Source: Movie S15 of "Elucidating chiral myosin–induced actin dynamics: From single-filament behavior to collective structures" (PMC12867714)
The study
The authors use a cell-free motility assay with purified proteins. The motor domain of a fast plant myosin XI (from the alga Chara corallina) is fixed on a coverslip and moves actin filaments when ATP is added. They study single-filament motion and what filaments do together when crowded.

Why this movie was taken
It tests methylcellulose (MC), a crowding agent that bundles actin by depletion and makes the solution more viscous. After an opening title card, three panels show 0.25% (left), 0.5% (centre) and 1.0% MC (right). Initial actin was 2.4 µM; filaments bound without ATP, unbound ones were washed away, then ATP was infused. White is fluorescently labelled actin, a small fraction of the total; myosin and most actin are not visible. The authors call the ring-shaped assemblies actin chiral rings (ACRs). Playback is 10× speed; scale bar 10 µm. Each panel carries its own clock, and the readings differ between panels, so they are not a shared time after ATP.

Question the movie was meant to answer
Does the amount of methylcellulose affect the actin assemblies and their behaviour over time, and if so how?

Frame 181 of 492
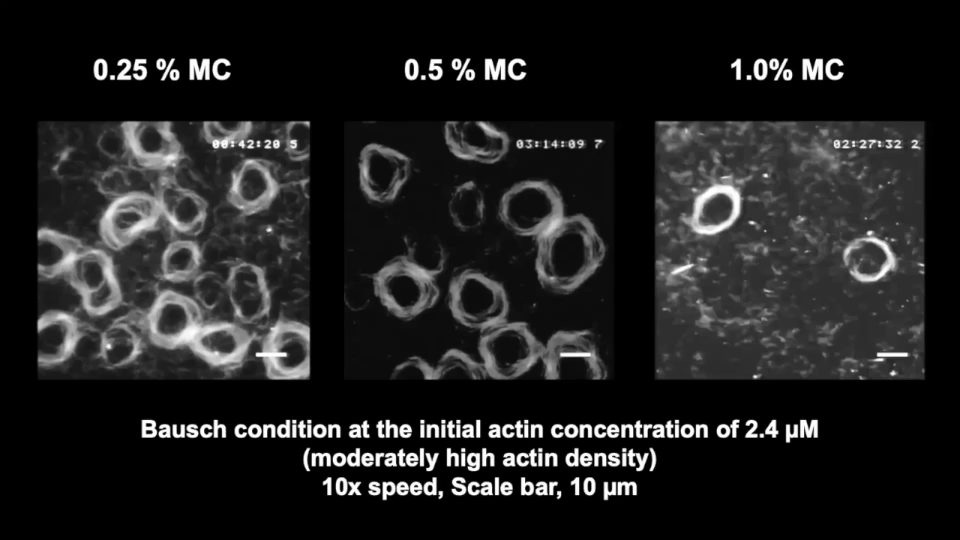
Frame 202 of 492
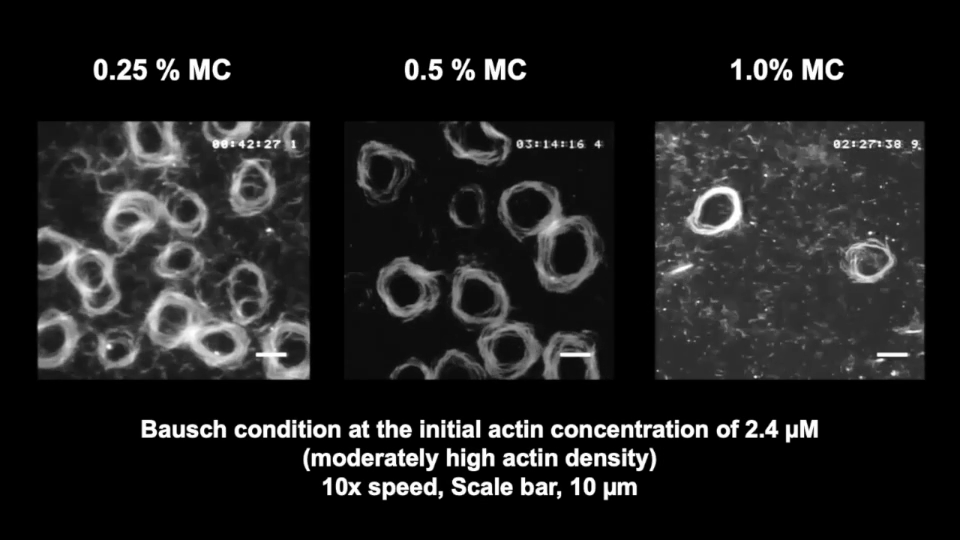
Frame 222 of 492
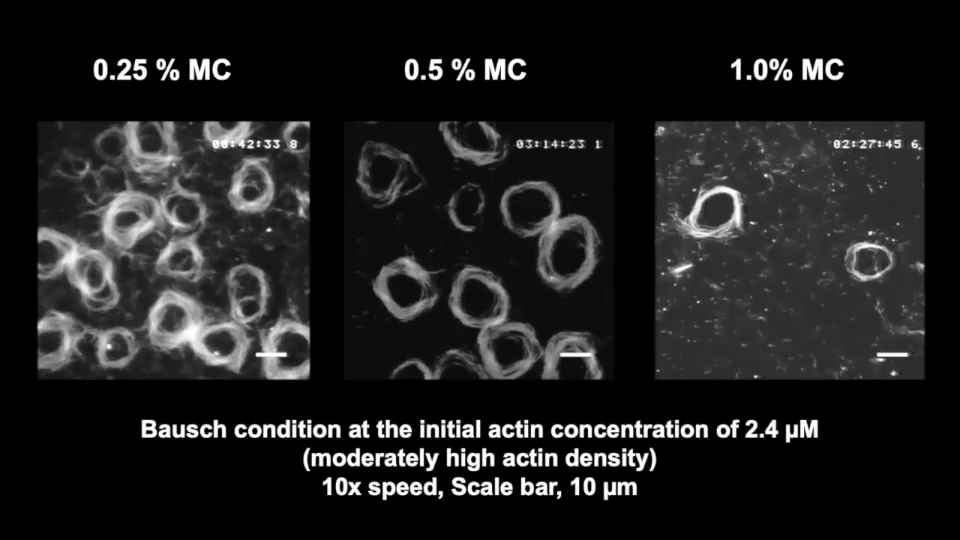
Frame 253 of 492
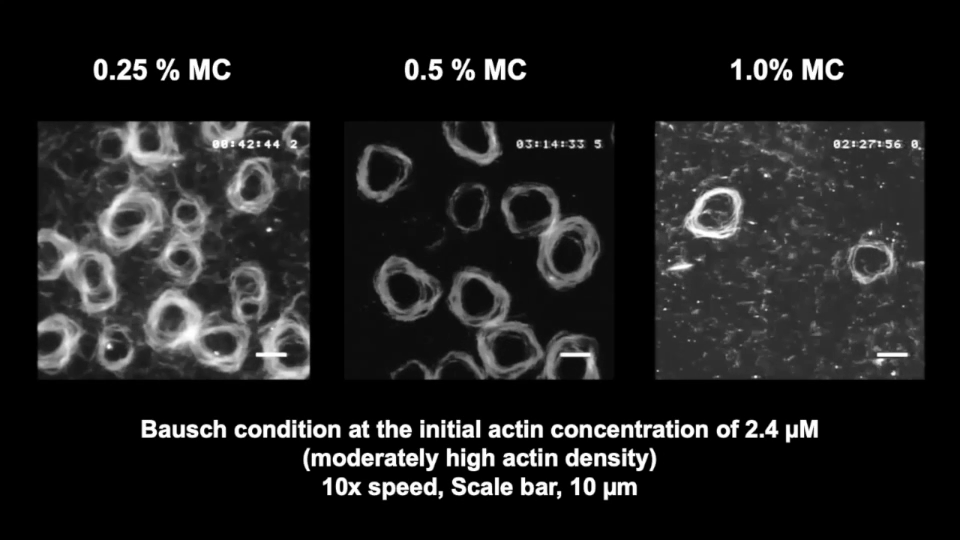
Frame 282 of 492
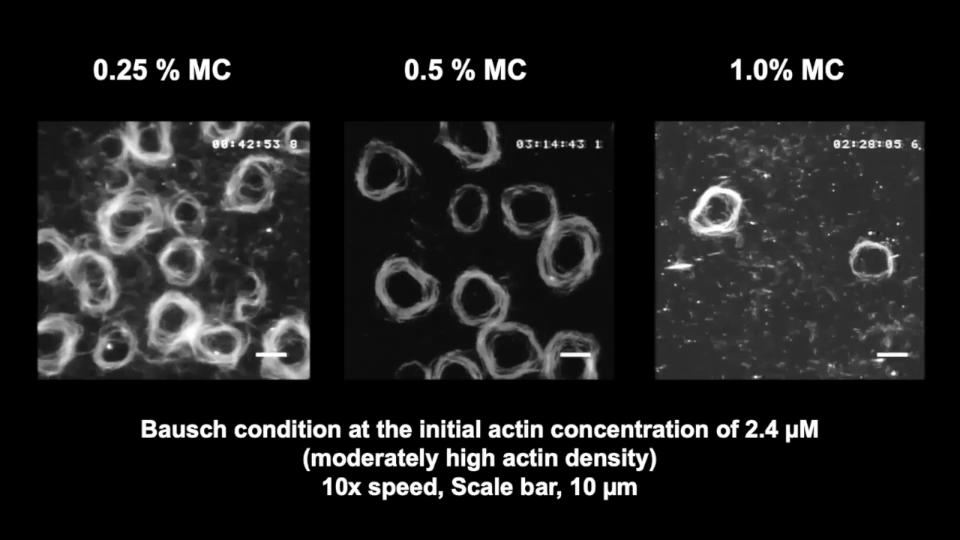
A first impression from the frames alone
The poorest ring grows while a rich neighbour loses actin: equalisation rather than coarsening. Seen: the thin ring starts as a narrow, gapped oval and ends wider, rounder and brighter (more than doubled, with fluctuations, in the earlier measurements). Its neighbour separates from the largest ring and loses about two-thirds of its signal, while the panel dims only by about a fifth. Inference: if rings captured filaments simply in proportion to their mass, rich rings should win. Here something favours the poor ring, perhaps saturable capture, or shedding that rises with wall crowding. Few free filaments are visible, so the transfer route is unclear; unlabelled actin or brief gliding between rings could carry it. This could be a size-regulating rule for chiral rings.

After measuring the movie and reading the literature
A faint actin ring refills beside fading neighbours
One faint rotating actin ring gains actin while its neighbour fades, but three of the four sparsest rings or ring fragments in that field vanish and an earlier still shows a full ring at nearly the same spot, so this looks like one unstable ring refilling or being replaced, not a rule that evens out ring sizes.

What cannot be shown comes first. No tool here can say where the sparse ring's new actin came from, and nothing covers the 108 s before the clip. A search for the same behaviour, a twofold dip and refill in continuous footage, found 0 of 42 rings, with one faint ring unresolved.

What is seen is one ring pair in one field. In 0.5% methylcellulose a sparse, gapped ring gains 2.3-fold in about 102 s (32.5k to 76.2k) while its neighbour falls to a third (160.8k to 55.2k). Frame noise is 1.6k, drift is negligible, and the panel dims by about 15%. The observation is real.

The inference that something favours poor rings is not supported. Of the four sparsest rings or ring fragments at the start, one grows and three disappear. The pair does not converge: the curves cross at frame 444 and the former rich ring stays poorer; at frames 365-397 both lose actin. Starting mass does not significantly predict gain in this panel: rank correlation +0.07 for seven rings, or -0.49 (p 0.33) if a ring cut by the frame edge is left out. That second value, and a slight narrowing of the spread among the six whole rings (CV 0.44 to 0.37), lean towards equalisation but are far from significant. Elsewhere the correlation is -0.78 in Movie S2 (p 0.008, ten rings), +0.24 in S3 (twenty) and 0.0 in S7 (seven), and +0.39 to +0.49 in 0.25% methylcellulose. So 1 of 3 other movies measured agrees, and S2 weakens to -0.59 when regression to the mean is guarded against. In S7 a richer ring grows while the poorer ring touching it dissolves.

The paper's own Fig. S9 adds the missing history. It shows the same field 108 s before the clip, with a complete thick-walled ring at nearly the sparse ring's place. The site went full, sparse, full. The same ring may have refilled, or a new one may have matured there; the record cannot decide. The paper reports ring loss in methylcellulose and capture and growth of rings, but I found no mention of refilling in the passages read.

The route is untested. Visible free signal drops from 14.2k to about 5k, less than the ring gained, with most actin unlabelled and the black level clipped. Direct passing may add some during contact at frames 430-485, but most of the gain came earlier across an empty gap. Compared with the nearest paper, which is the source itself, what remains new is a single case of possible reversible ring loss, and a negative test of a size rule.

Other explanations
1. Equalisation or a size-regulating rule (first reader): about 0.1. For: S2 rho -0.78, p 0.008, n = 10; six whole 0.5% rings rho -0.49, p 0.33. Against: guarding against regression to the mean weakens both (-0.59; -0.26); S3 +0.24 (p 0.31, n = 20), S7 0.0 (n = 7); 0.25% MC +0.39 to +0.49 (p 0.15-0.26, n = 10, approximate ROIs); 0.5% with the edge ring +0.07 (n = 7); crossing at frame 444 instead of convergence; 3 of 4 sparsest objects lost; the heaviest loser among the whole rings was not the richest.
2. Direct neighbour-to-thin transfer: about 0.15 as main cause. For: contact episode 430-485, +20k and -9k. Against: +39k came by frame 365 with an empty gap; increments not mirrored. Unlabelled or brief gliding cannot be excluded.
3. Focus, illumination, drift or bleaching: under 0.03. Neighbours change in opposite directions; sharpness does not fall; bleaching cannot give a gain.
4. Chance in the labelled fraction (about 1:300): under 0.05 for the whole change; wall coverage also rises.

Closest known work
Nearest: PMC12867714 (source, opened): same rings; ring loss in MC, maturation growth and filament capture are reported. Left as new: one site going full, sparse, full in 0.5% MC, and the negative test of mass-dependent gain.
PMC5489493 (opened, passages): dense actomyosin motility assay; clusters coarsen into phases of fixed density, with filament recruitment and loss. Same: exchange between assemblies and a dilute phase. Differs: moving polar clusters, not chiral rings in MC.
PMC5979038 (opened, passages): FtsZ chiral rings, unstable when dim, opening, fusing or closing, later thickening. Differs: treadmilling, subunit turnover.
PMC10709145 and PMC9095588: search hits, not opened. The myosin ID ring paper that the source mentions did not appear in the search.

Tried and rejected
Mass-equalisation in five fields (0.5% and 0.25% MC, S2, S3, S7): rho -0.49/+0.07 (without/with edge ring), +0.39 to +0.49, -0.78, +0.24, 0.0; no consistent sign, only S2 significant.
Dip-and-refill search run as an added test, against my own reading: 0 of 42 (6 in 0.5% MC, 10 in S2, 19 in S3, 7 in S7); S3 ring 0 exceeded the threshold only because its signal falls to background under uneven flickering light, so unresolved; best clear score 1.88 in S7 (a ring that later dissolves), thin ring itself 1.37 within the clip.
Mirror-image exchange: r = -0.15. Speck bleaching control failed. First 0.25% ROIs misplaced and discarded; redo approximate, some ROIs span ring edges. First watershed lost the thin ring in many frames. Fig. S9 not loadable as pixels, compared by eye. S14 not measured.
Visible take-over case: S7, no MC, the poorer of two touching rings falls 192k to 29k while its partner rises 284k to 564k, the reverse of equalisation. It happens around 590-650 s by Fig. 2C's clock, near when the paper says rings stabilise, and sits in tension with 'never detected without MC'.

